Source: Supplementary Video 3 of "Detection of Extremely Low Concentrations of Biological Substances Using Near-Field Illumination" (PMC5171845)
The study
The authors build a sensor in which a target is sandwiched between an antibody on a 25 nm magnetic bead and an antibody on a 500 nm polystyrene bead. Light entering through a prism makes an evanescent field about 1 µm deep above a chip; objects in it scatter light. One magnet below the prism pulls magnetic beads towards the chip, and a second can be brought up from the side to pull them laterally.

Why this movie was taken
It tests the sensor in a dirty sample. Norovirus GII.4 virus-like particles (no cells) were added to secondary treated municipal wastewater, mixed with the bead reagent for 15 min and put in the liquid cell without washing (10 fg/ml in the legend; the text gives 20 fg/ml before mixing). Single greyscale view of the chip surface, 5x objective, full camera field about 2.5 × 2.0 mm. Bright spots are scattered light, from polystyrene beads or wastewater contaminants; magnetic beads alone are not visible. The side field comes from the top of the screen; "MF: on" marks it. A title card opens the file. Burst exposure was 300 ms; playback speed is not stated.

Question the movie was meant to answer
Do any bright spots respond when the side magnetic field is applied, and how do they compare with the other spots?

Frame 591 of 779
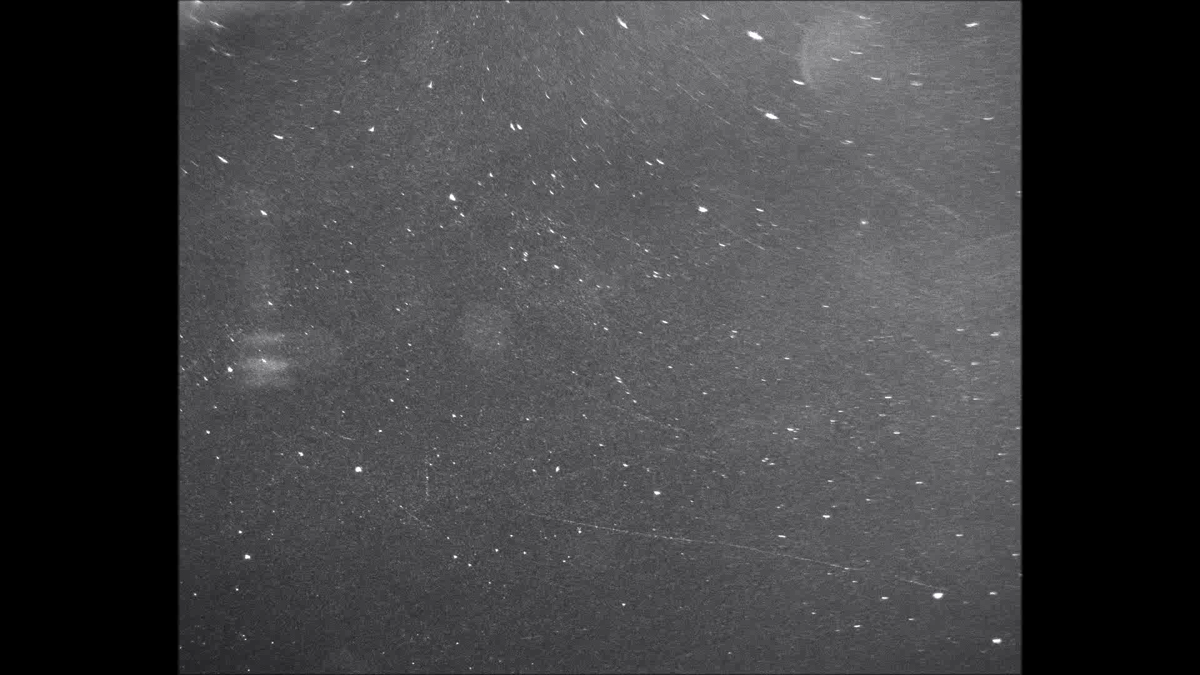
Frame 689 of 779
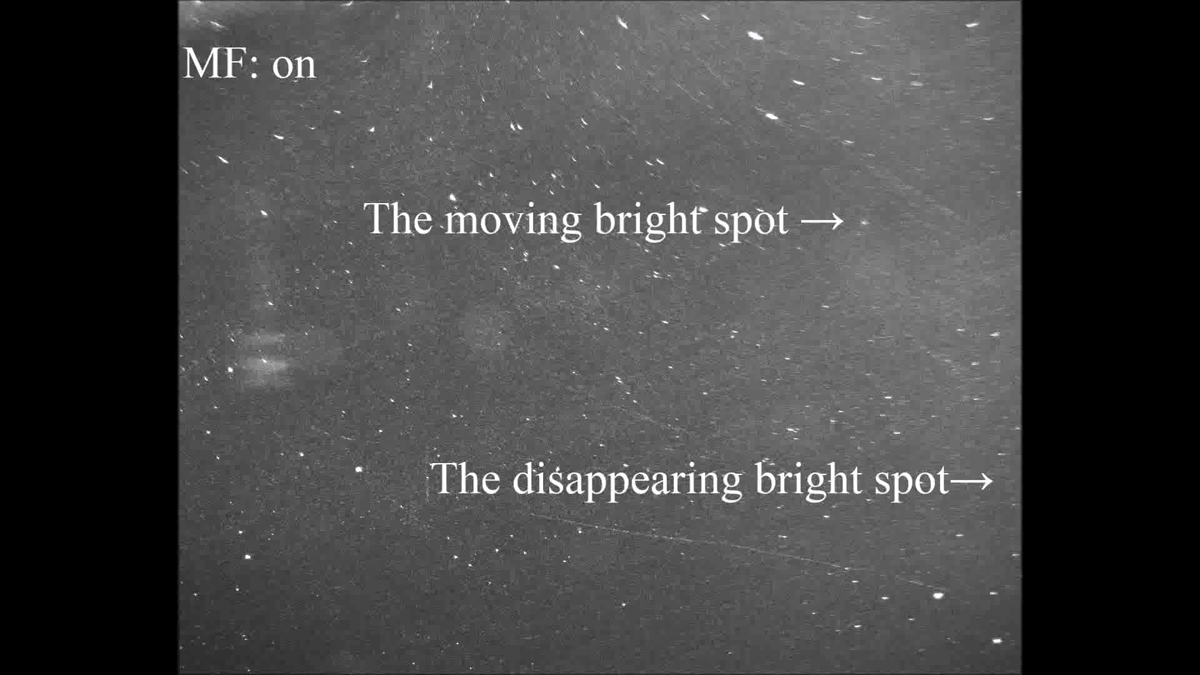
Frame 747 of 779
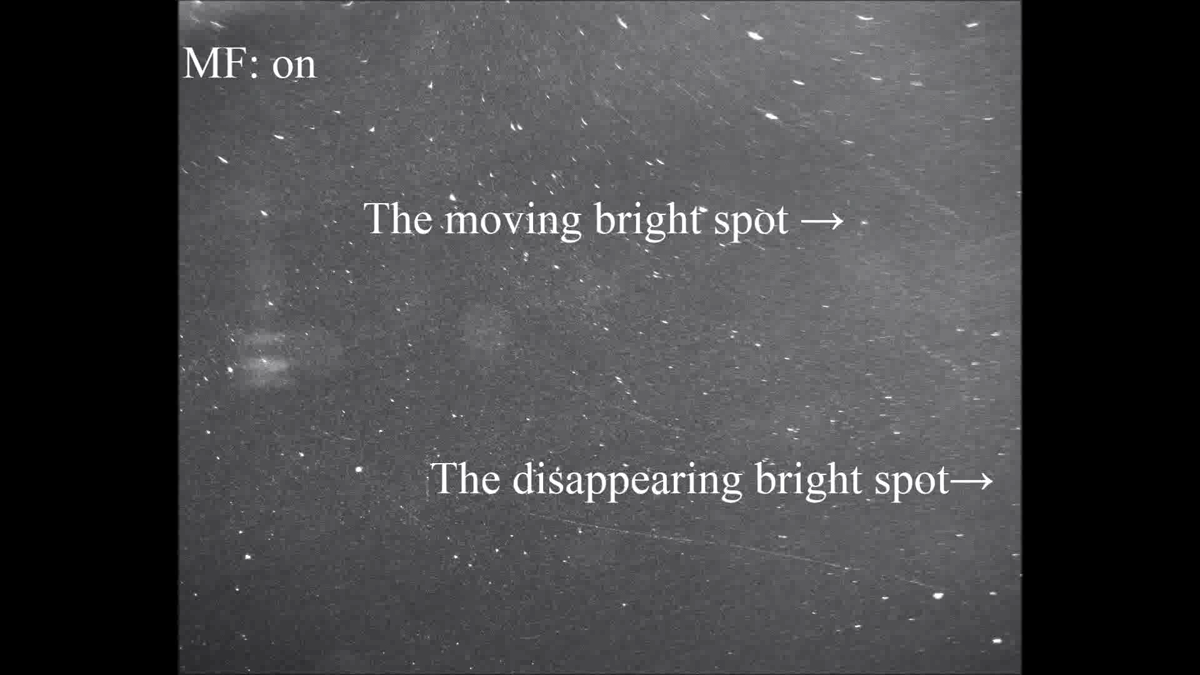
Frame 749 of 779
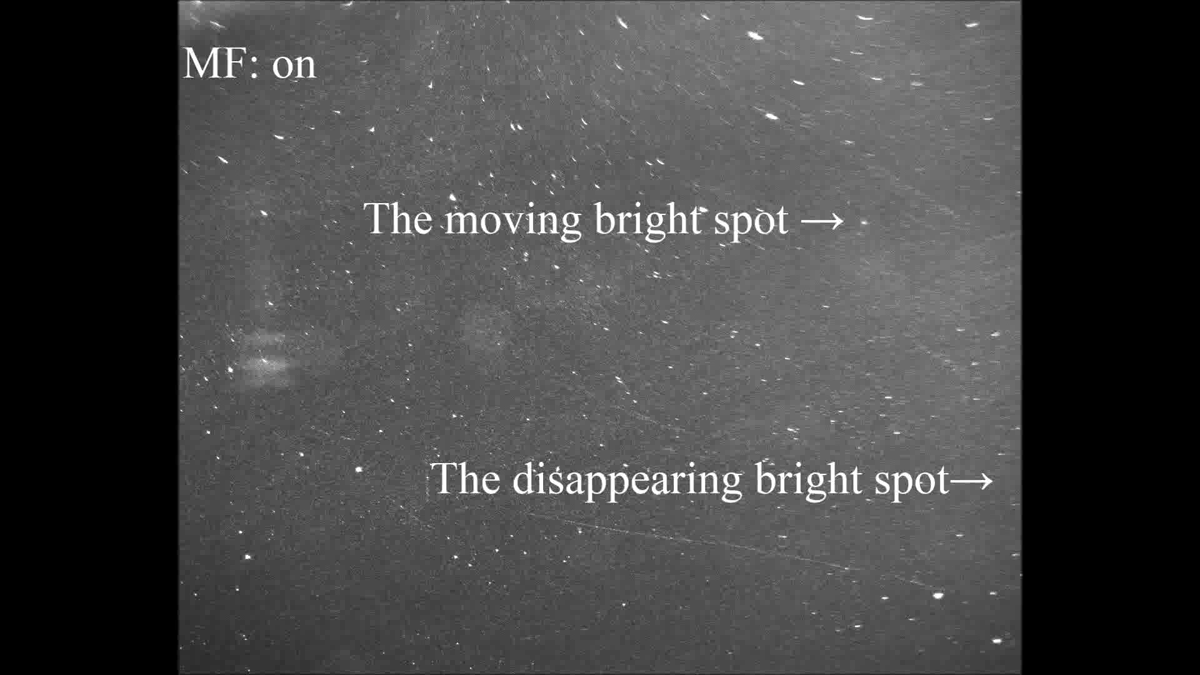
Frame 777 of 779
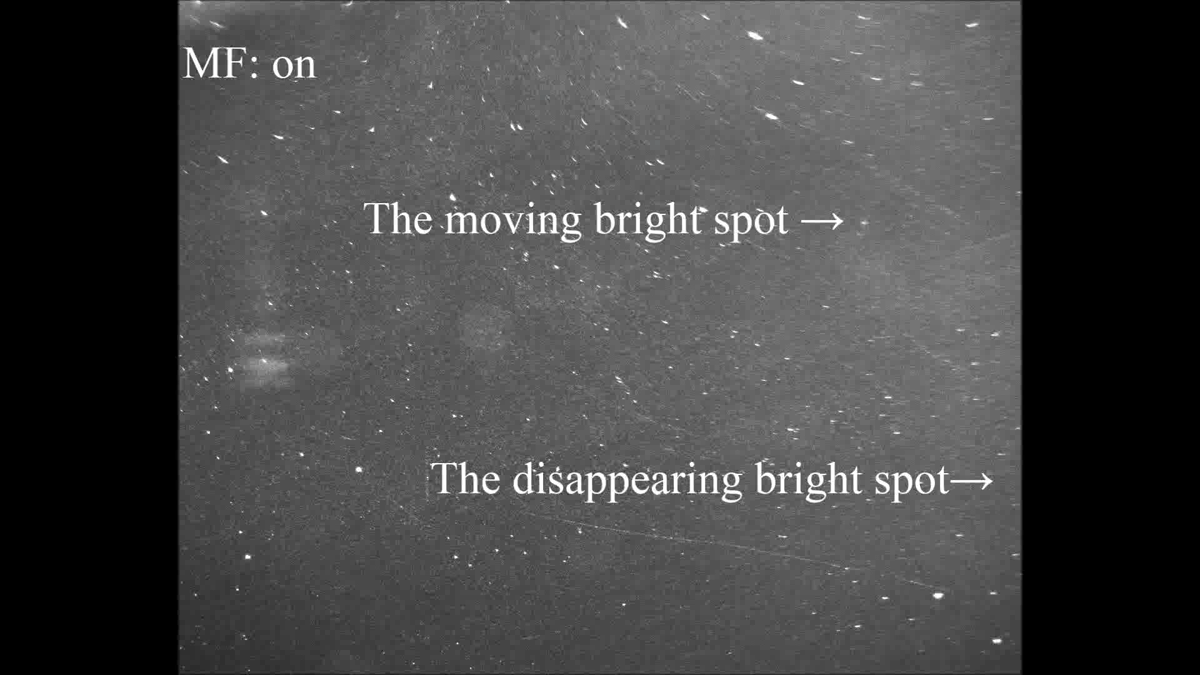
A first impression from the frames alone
The runner is dark under 'off', enters the lit layer only after the side field comes on, and leaves again while still pulled. Seen: the site is dark under 'MF: off'. A trace appears just after the switch (about 675), the body is plain by about 713, travels toward the side magnet, and is gone by about 755 with the mark still 'on'. Known: the lower magnet should already have drawn a tagged complex into the roughly 1 µm layer. Inference: the body was either above the layer or arriving from elsewhere, so the side field may push bodies through the layer rather than only drag those already in it. If so, lit spots before the pull undercount tagged complexes, and a short residence could cause misses.

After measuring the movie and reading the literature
A runner enters the light mid-field, flickers, leaves
In one movie, one speck that was dark lit up in the middle of the picture as the side magnet arrived, flickered while travelling about 35 micrometres towards the magnet side, and went dark again, which bobbing in and out of a very thin lit layer could explain.

The runner is one event in one of three movies. Its cause is untested: no height was recorded, no wastewater control without virus-like particles is reported, and one event cannot give on/off rates.

What is seen supports the first reader's sequence. In the enlarged clip nothing comparable appears near the runner before frame 299, where artificial blobs of amplitude 15 would all have been recovered, although very faint ones would not. At 299, the exposure in which background light jumps as the magnet arrives, a faint blob appears and moves without a gap along the line of the later bright run. It saturates at 321-325, nearly vanishes at 327, flashes again at 329-333 and is lost after 343. The replay shows the same two flashes. The picture itself does not move by a pixel.

The track covers about 35 um, hundreds of micrometres from any edge, so the body did not come in from the side; the simplest reading is that it came lower. The paper's calculated field falls from 124 to about 1 in 1.2 um. An eight-fold change then needs about half a micrometre, less than a free 500 nm bead diffuses in one exposure. Brownian bobbing is enough for the flicker, entry and exit, though onset exactly at the switch leaves room for a field effect on height.

The other movies are mixed. Both Video 1 movers examined, and the Video 2 aggregate in the 16 frames viewed, were lit beforehand: appear-run-vanish repeats in 0 of 2. One Video 1 mover flickers more than ten-fold, the other runs steadily. A spot there blinks without running, off and on, and the legend calls blinking Brownian.

The premise that the lower magnet should already hold a complex in the layer is doubtful. I estimate about 0.3 fN on one 25 nm bead; a magnetophoresis paper makes the same general point. The same estimate falls at least thirty-fold short of the lateral drag, so an aggregate, or flow stirred by the magnet, is likelier than a single-bead complex.

Labels are imperfect: in Video 1 movement precedes 'on' and stops while 'on' remains. In Video 3 background stays raised as the runner goes.

Figure 4 already plots this spot as seen only after the field, and the text says such spots are 'brought into the field of view'. What is left is a detailed description of one event and an untested idea that short residence in the layer adds to the undercount.

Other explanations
1. Side field drives the body down into the layer and out again (first reader): onset in the switch exposure fits; the brightness course is not a single rise and fall (13-9-32-108-24-80-111-34-9). Needs a height measurement; not testable here. About 20%.
2. Flow stirred by the moving magnet carries an unattached bead or wastewater particle: not excluded. Drag at about 2.4-8 um/s is about 11-38 fN, 30 times or more my estimate for one 25 nm bead. Needs a no-VLP wastewater control. About 30% for the lateral motion.
3. Chance arrival at the switch: one event; under 10%.
4. Compression hiding an already bright body: the clip would have shown amplitude 15 or more in frames 271-297 by post-decoding injection; under 5% for a bright body, open for a very faint one.
5. Stage jolt: excluded for Video 3 (under 1 px). Video 1 does shift about 2.5 px when its magnet arrives and back at the end, small beside its 100 px run.
6. Lateral entry from the edge: excluded for the observed track, which starts hundreds of um inside.
7. Rotation of an irregular aggregate as the flicker: not tested; about 10%.

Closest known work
Nearest: PMC5171845 (source, opened). Same: this event plotted as 'only after', and blinking ascribed to Brownian motion in the sister movie. Different: no brightness track, no vanishing, no undercount-by-height argument. PMC10993306 (opened, passages): usual permanent-magnet separators give gradients below 100 T/m, insufficient for 5-30 nm particles to overcome thermal energy; bears on weak holding by the lower magnet, no evanescent sensing. PMC4285862 (opened, passages): evanescent intensity falls exponentially with distance; general optics, no magnetic beads. Searches at checks found nothing closer. Reading particle height from evanescent scattering (total internal reflection microscopy) is recalled knowledge, not found in these searches. Left as new: only the frame-by-frame description of one event and the untested undercount idea.

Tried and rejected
Replay alone for the dark-under-off claim: flat at this site in early frames. Raw single-pixel peak for the 299-303 trace: below earlier background maxima (25-30 against up to 40); only the matched filter shows it. Counting appear events by thresholds: most hits are fixed spots changing with keyframes or shifting, so no rate was drawn; the runner is the only long translating track in the two Video 3 clips. Candidate A (1007,481) is the paper's own disappearing spot (blue in Fig. 4) and blinks before the switch; B (396,347) changes in place in both periods. Label as field record: Video 1's mover shifts upward by 8 px over about three exposures before the label, and stops near frame 338 when background falls from about 38.9 to 37.5 with 'on' still shown. Automatic traces of the Video 2 aggregate and the Video 1 full-display movers failed: the first box missed its target and the others locked on to printed arrows; only the frames seen by eye are used.

